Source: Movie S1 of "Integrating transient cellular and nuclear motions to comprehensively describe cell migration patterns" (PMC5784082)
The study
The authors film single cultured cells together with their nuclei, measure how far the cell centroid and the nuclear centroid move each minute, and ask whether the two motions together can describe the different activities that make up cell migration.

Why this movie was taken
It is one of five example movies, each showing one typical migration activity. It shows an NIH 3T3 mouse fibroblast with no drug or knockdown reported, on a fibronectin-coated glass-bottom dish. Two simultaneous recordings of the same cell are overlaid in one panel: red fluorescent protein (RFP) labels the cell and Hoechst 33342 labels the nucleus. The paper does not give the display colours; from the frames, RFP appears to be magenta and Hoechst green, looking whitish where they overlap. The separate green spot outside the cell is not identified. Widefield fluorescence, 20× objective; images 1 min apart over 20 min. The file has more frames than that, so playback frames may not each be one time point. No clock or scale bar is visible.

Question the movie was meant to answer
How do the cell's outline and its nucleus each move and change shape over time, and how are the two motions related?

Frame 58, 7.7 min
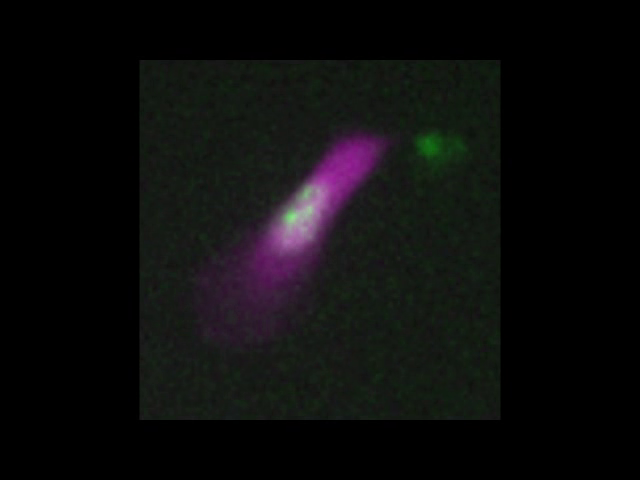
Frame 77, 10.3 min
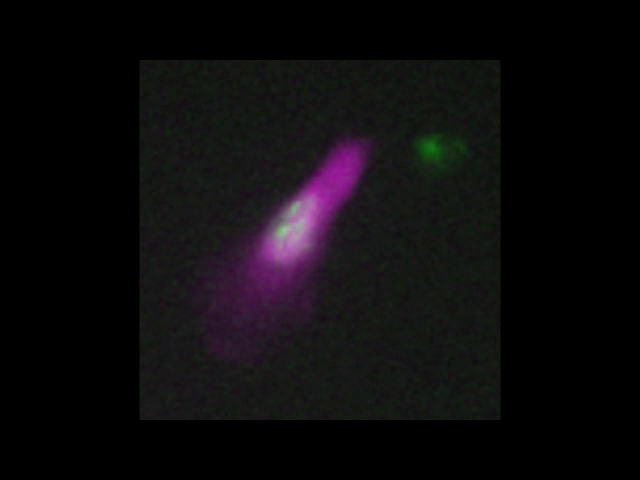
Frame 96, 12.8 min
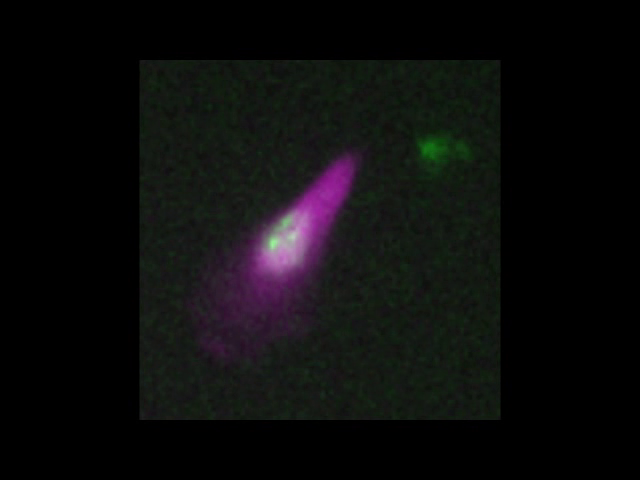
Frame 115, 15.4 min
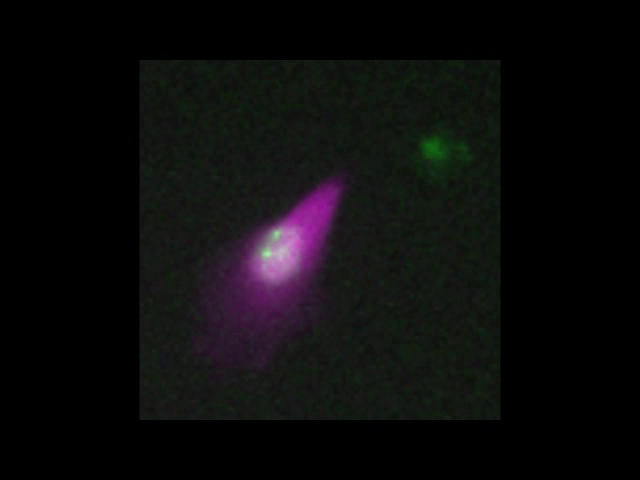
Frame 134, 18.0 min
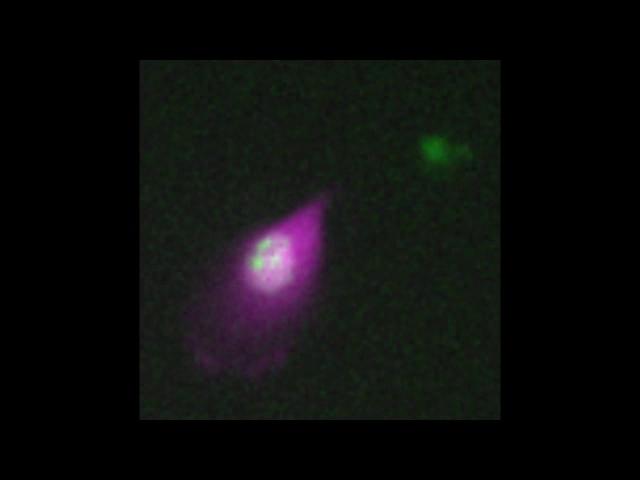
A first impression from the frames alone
The nucleus starts to round before the rear margin closes in on it. From about 8 to 13 min the rear and nucleus advance at similar rates, so the gap between them stays nearly constant. Yet the nucleus already shortens and widens, and its main chromocenter pair begins to approach. The fast closing of the rear comes only afterwards. This order weakens the notes' suggestion that the approaching rear margin imposes the rounding. Onset falls just after the tail's strand is lost, so a drop in long-axis tension, or widening of the cell at nuclear level, fits better (inference). Because nuclei freed from fibroblasts are reported to stay elongated, passive recoil would be the surprising answer.

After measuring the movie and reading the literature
Nucleus rounds before the cell's tail closes in
In one crawling mouse fibroblast (the only tail-detachment movie supplied), more than half of the nucleus's change from long to round happened before the tail began to catch up with it; the cause was not tested.

Causal tests are missing: there is no actin or force signal, no z-stack, no tail cutting and only one detaching cell. What can be settled is the order of events in that cell.

A crawling fibroblast's nucleus often lies near a narrow tail that must let go. Here the nucleus starts as a long ellipse and ends nearly round. In 1 of 1 detachment events, 59-66% of that change, depending on mask level, is complete by 12.25 min. The thick tail's distance from the nucleus stays at 103-112 px and breaks only at about 12.75 min, then shrinks at nearly 6 px/min. Discarding everything before 4.5 min, when RFP brightness steps down, still leaves 53-61%. A qualification: the faint terminal strand shortens during the first 8 min, so the gap is constant only for the thick tail, or for all contours after about 8 min. The rounding speeds up near 8.5 min, as the strand signal disappears. Nuclear area holds while one axis shortens and the other grows, and a chromocenter pair converges, which speaks against tilt or blur.

Why it rounds is inferred. Cell width beside the nucleus grows fastest when rounding is fastest, and the nucleus leaves a neck hardly wider than itself. In S5 nuclear shape and local width move oppositely through a full cycle. Against this, step-to-step correlation in S1 is weak, width keeps rising late when rounding has nearly stopped, and in S4 the cell widens without nuclear change, though that nucleus was already round. Whether width is gained by the nucleus advancing or by margins moving out depends on the contour: four of six favour advance, two favour margins. Lost tension remains a serious rival, although the strand fades gradually. Front compression fits badly, since the front gap shrinks fastest while the nucleus is still elongating.

The source paper names relaxation from elongated to rounded in this event, but places it after anchorage detaches, 'without forward motion'. Its Fig. 1b outlines already hint at earlier rounding, and the nucleus keeps advancing late. Fig. S1 concerns S5 only.

The nearest work opened, PMC8730821, reports that fibroblast nuclei round when the cell widens beside them, and that freed elongated nuclei do not relax. What is left as new is modest: the measured order of events in one spontaneous detachment, correcting the paper's description of this example.

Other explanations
1. Lower long-axis tension as the strand goes (about 30%, may act together with the above). For: AR speed-up at 8.5 min coincides with the end of strand signal. Against: the strand fades over about 6 min with no snap; freed elongated fibroblast nuclei do not relax (PMC8730821). Force unmeasured.
2. Front margin compresses the nucleus. For: front gap shrinks 3.2-3.4 px/min at 3-12.75 min. Against: it shrinks fastest (5.9 px/min) at 0.3-3 min, when AR is flat and the long axis lengthens. About 5%.
3. Rear margin imposes the rounding (about 7% for the early phase). Against: no approach of the thick tail at 8.5-12.75 min; at 16.5-19.3 min it closes at 6 px/min while AR changes 0.023/min, though a nearly round nucleus limits that test. For: the faint strand shortens early; a contribution at 12.75-16.5 min is possible, where AR falls 0.071/min.
4. Tilt, defocus or bleaching (about 3% for the main phase; open for the 3-4 min onset).
5. Relaxing overhead actin cables, or height or volume change (about 5%): no data.

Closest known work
PMC8730821 (opened in passages): fibroblasts crossing from line to open fibronectin patterns rounded their nuclei only when cell width expanded beside the nucleus, not when only the front expanded; microdissected elongated nuclei did not relax. Same: rounding tied to width beside the nucleus. Left as new: one spontaneous tail detachment on uniform fibronectin, with over half the rounding before the rear closes.
PMC5784082 (source, opened): calls it relaxation and places it late.
PMC5037420 (opened in passages): earlier CN paper; passages seen do not describe rounding.
PMC6627020, PMC11338266 (not opened; abstracts only): nuclear deformation or recoil in confining pores and channels.

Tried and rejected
- 'Width gain comes almost wholly from nuclear advance' (my first reading, from 2 thresholds): narrowed after six contours split 4 to 2.
- Front compression as main cause: the front gap shrinks fastest while AR is flat.
- Tilt or defocus for the main phase: checks.
- Gap constancy as an artefact of the bent tail: straight and along-tail distances agree on a break near 13 min.
- Sudden tension release: the strand fades over about 6 min.
- Correlation in S1: level values are uninformative with monotonic trends; step values weak (width -0.28, length 0.00).
- Noisy front estimate replaced (a check by 14, median-filtered in 35); a red-sum printout in a check used a wrong column, replaced in a check.

